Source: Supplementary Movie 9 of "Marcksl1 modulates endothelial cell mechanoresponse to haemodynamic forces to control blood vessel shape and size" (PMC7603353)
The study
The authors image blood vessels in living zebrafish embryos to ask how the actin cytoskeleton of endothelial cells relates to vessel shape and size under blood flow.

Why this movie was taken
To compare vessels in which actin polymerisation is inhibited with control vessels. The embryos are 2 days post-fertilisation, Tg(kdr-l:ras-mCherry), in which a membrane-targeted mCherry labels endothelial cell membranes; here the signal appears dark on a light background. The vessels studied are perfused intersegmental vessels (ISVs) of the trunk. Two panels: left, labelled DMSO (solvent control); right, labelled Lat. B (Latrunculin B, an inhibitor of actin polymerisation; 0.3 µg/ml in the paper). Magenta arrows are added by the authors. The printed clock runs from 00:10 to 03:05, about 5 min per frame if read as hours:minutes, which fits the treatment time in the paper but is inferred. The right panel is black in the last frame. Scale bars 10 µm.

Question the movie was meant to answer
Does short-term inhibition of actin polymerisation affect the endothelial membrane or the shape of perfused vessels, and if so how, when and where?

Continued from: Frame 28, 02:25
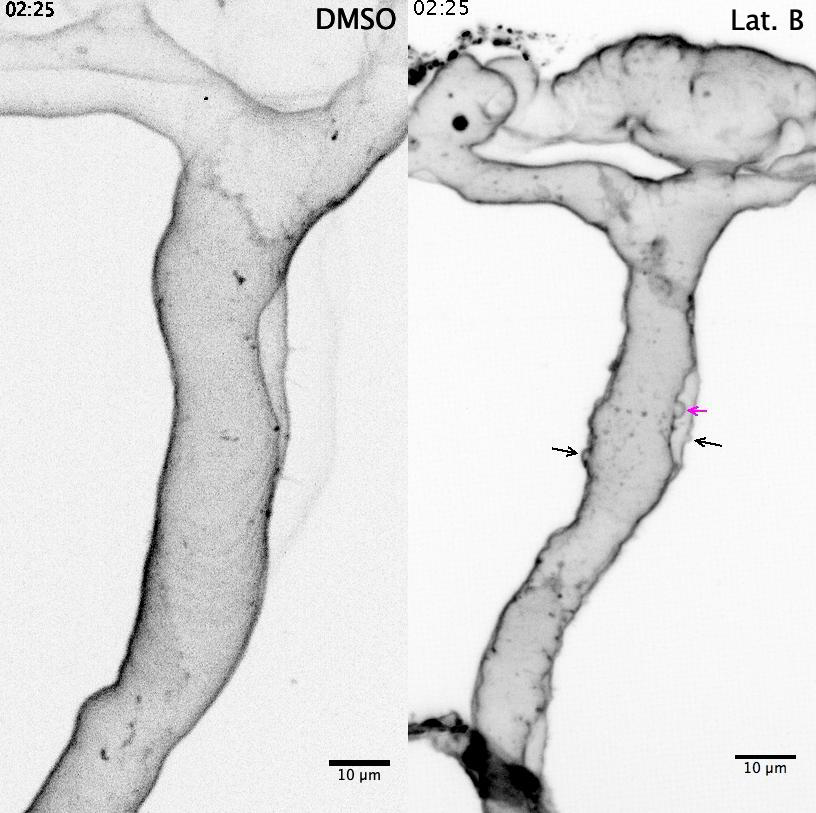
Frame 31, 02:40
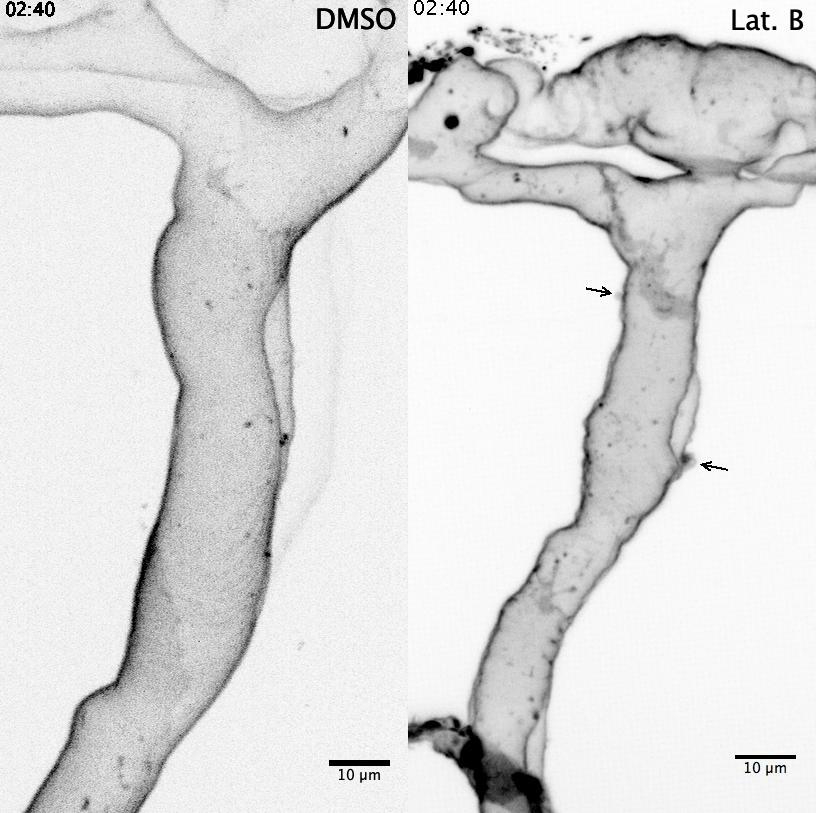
The Latrunculin B endothelium finishes one round of inverse blebbing and quietens on its luminal side, while tissue-facing blebs continue. At 02:30 two small luminal bulges press toward the outer membrane near the dorsal end of the pale compartment. By 02:35 the luminal membrane there has straightened and it stays smooth, as expected if residual actomyosin pulls herniations back within minutes. A shallow outward bleb lingers on the compartment's outer membrane to 02:35. By 02:40 a dense tuft of ras-mCherry membrane juts from its ventral tip, probably a bleb crumpling as it retracts, and a faint bleb rises on the opposite dorsal wall.

At the dorsal junction, one membrane patch narrows to a line while the other persists as a flat, sharp-edged band across the vessel neck. Overlapping cell edges therefore explain these patches better than leftover crumpled membrane, although the earlier pockets may still have been inflated.

A mid-vessel mesh returns at 02:35 and loosens by 02:40. The control sends out a side filopodium at 02:30 and retracts it, without blebbing.

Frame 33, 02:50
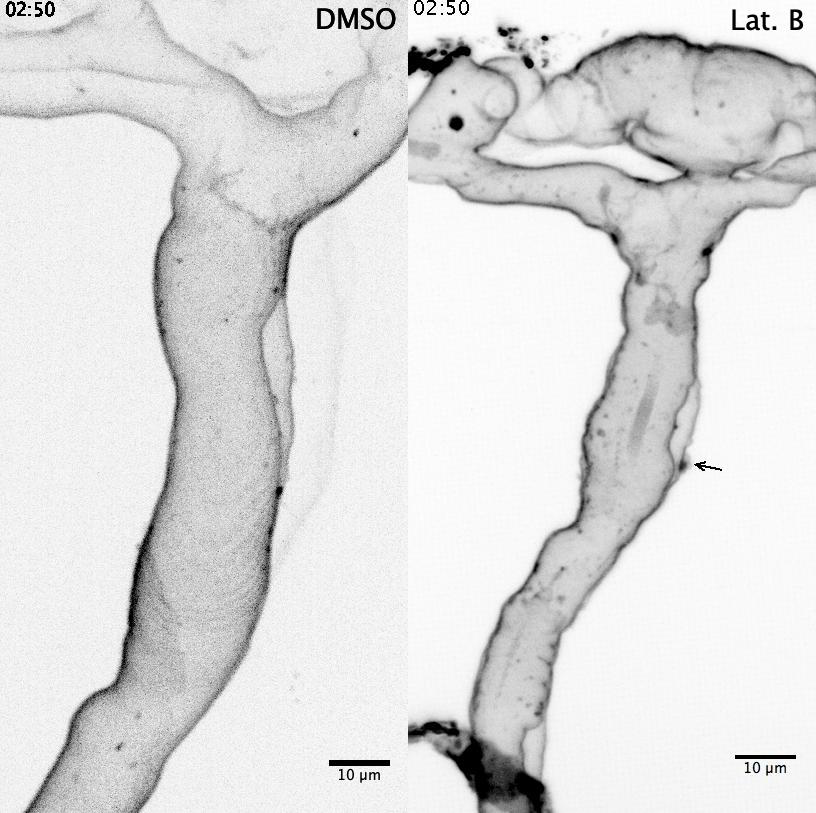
The Latrunculin B endothelium resumes luminal deformation after a short lull, while its outer bleb remnant finishes retracting. The tuft at the ventral tip of the pale compartment compacts by 02:45 and is only a small dense stub by 02:50, as expected if residual actomyosin draws in crumpled membrane faster than it can be flattened or internalised. The luminal membrane there is still smooth at 02:45, but by 02:50 it undulates toward the outer membrane, probably the start of new inverse blebs. The faint bleb on the opposite dorsal wall is gone.

At the vessel neck, the membrane band contracts into a lobed patch and the walls gain notches and dense knots. Overlapping cell edges may be losing their straight shape as support weakens. A streak about 13 µm long appears mid-lumen only at 02:50. Similar streaks lasted one frame each at 01:40 and 02:10, so a passing blood cell is more likely than a fold.

Calibre hardly changes in this interval, but beside the compartment the lumen is now about 14 µm wide against 10.5–11 µm at the start. The control has widened at least as much, so this slow widening is not specific to the inhibitor. The control's dense spot near the ventral end of its cell body lies about 9 µm beyond the one at 02:40, but a spot stood there at 02:35 too, so this need not be growth. Its wall remains unblebbed.

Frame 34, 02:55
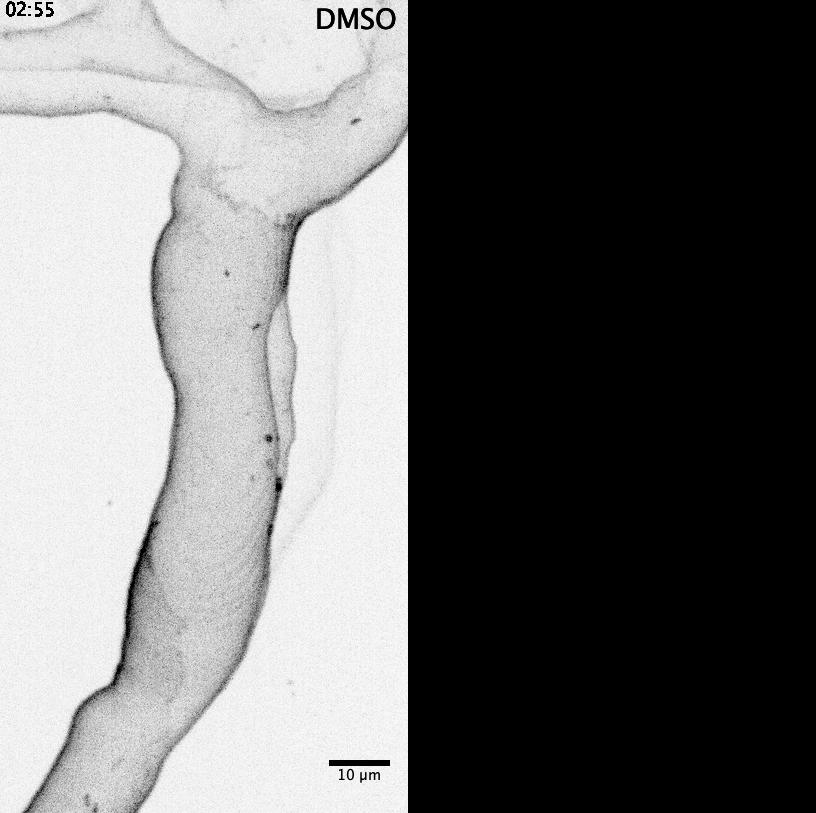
The control endothelium keeps a smooth, taut wall to the end of this comparison, as expected where actin renewal continues. Between 02:50 and 02:55 its calibre holds near 16 µm at the kink, 17–18 µm just below it and 20 µm near the ventral shoulder, against about 12–13.5 µm at 00:10. The probable cell border persists, and no bleb appears on either face. So a tube can widen by roughly a third to a half without fine membrane disorder. The cause of the widening is not shown; flow, growth or recovery from mounting could contribute.

The dense spot at the ventral end of the cell body stays in nearly the same place. The cell body's outer membrane bows slightly away from the tube and looks smoother, without distinct filopodia. New ras-mCherry spots near its ventral end could be vesicles or small membrane folds.

The Latrunculin B recording has ended, leaving a blank panel, so we cannot tell whether the luminal undulations at 02:50 became inverse blebs or whether that vessel eventually recovered, dilated or collapsed.

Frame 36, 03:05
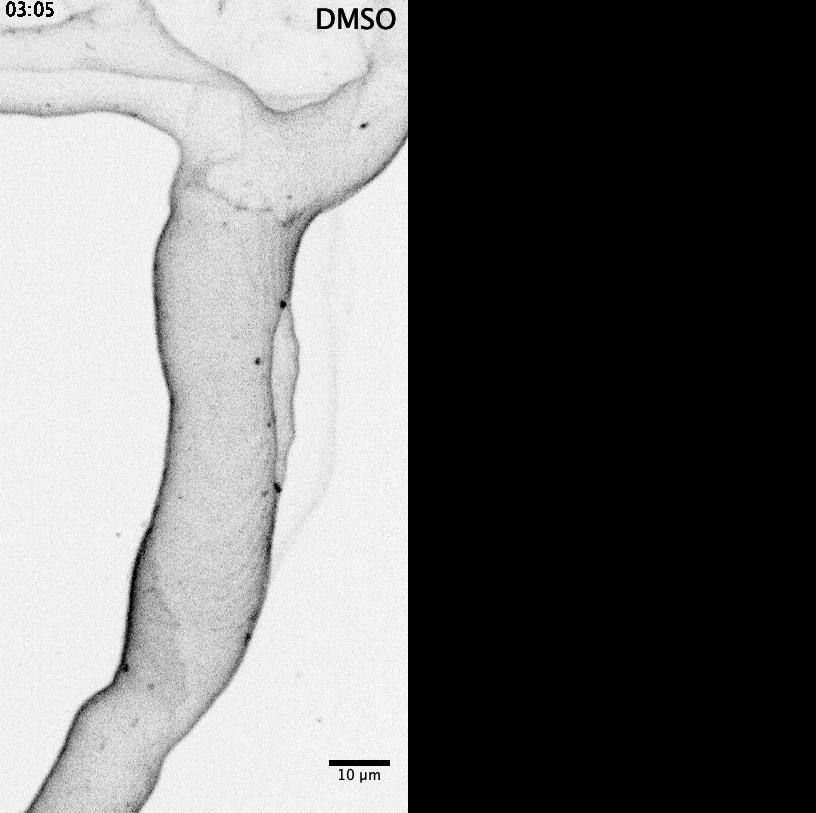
The control endothelium is still remodelling its cell edges and handling membrane internally, without losing support on either face. Its walls remain smooth and unblebbed to 03:05. The dorsal tube straightens slightly and the corner at its neck rounds, with only a slight change in calibre.

At the neck, the probable cell border becomes a clearer, wavy line, with a denser ras-mCherry patch at one wall. A rounded pale notch about 3–4 µm across appears beside it by 03:00 and widens by 03:05, probably as overlapping cell edges shift. Similar outlines can thus form without inhibitor, so the Latrunculin B neck pockets are weak evidence for inflation, unlike the small blebs along its walls.

Dense ras-mCherry spots change position between frames, probably vesicles, though 5-minute sampling cannot track them. The cell body is now a smooth lens between two membranes, and no distinct filopodia return.

Overall, blocking actin renewal probably destabilises the membrane locally without changing tube calibre beyond what the control shows, judging from these two vessels.

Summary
Flow keeps these intersegmental vessels inflated, while cortical actin under the endothelial membranes probably bears local load and pulls back bulges. At 00:10 both walls were nearly smooth. In the Latrunculin B vessel, a first inward spur appeared by 00:15, the ventral wall folded from 00:25, long filopodia had mostly gone by 00:35, and scalloping spread dorsally by 01:00. Small blebs began on both faces at 00:45: two tissue-facing bulges and a pocket of luminal membrane pushed into the cell, consistent with an inverse bleb. Blebs were larger and more frequent from 01:05, with larger luminal pockets at 01:20–01:25. Most bulges shrank within one or two frames, so some contractile repair probably remained. Deformation came in bouts: many sites at 01:30–01:35, partial recovery by 01:55, renewed activity from 02:00, and fresh luminal undulation at 02:50, the last treated frame. The treated lumen first narrowed by about 1 µm, then widened dorsally from about 10.5–11 to 14 µm. The control widened along its whole length, from about 12–13.5 to 16–20 µm, and its filopodia came and went, yet apart from brief luminal waviness at 00:15 its walls remained smooth and unblebbed.

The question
Partly. In this embryo, short-term Latrunculin B disturbs the endothelial membrane: folds from 00:15–00:25 (clear at 00:35), and outward blebs and luminal pockets from 00:45, scattered along the wall and visible on both faces where the cell is thick enough to separate them. Frames 01:25, 01:35 and 02:25 show this best against the control. Tube shape is affected mainly as fine irregularity; the vessel neither collapses nor balloons, and its slow widening is no greater than the control's. One vessel per condition, different starting shapes, unmeasured flow and no actin marker limit the answer. The movie supports a cortical cause but does not prove it. In the same study, a laser wound to the cortex of a vessel wall made a bleb at that spot only, which fits local weakening as sufficient.

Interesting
Blebbing came in bouts, with a lull around 01:50–01:55. Residual actin might rebuild between failures, or blood pressure might vary. I am fairly sure of the bouts in this vessel, unsure of the cause. Faster imaging of membrane and F-actin, with heartbeat and flow recorded, would separate these.

Round membrane profiles and folds recurred near the mid-vessel bend (01:10–01:30, 02:15–02:20, looser at 02:40). A junction, curvature or locally weak cortex could make this site vulnerable; recurrence is fairly certain, the reason is a guess. Junction labelling and mapping of blebs across many vessels would test it.

Both vessels carry a pale compartment between luminal and tissue-facing membranes, probably a thick cell body. It offers a matched comparison: the control's luminal face never blebbed, whereas the treated one did so repeatedly. I am fairly confident of the resemblance, less so that it holds the nucleus; a nuclear marker and optical cross-sections could identify both, and drug washout could test whether the treated membranes recover.

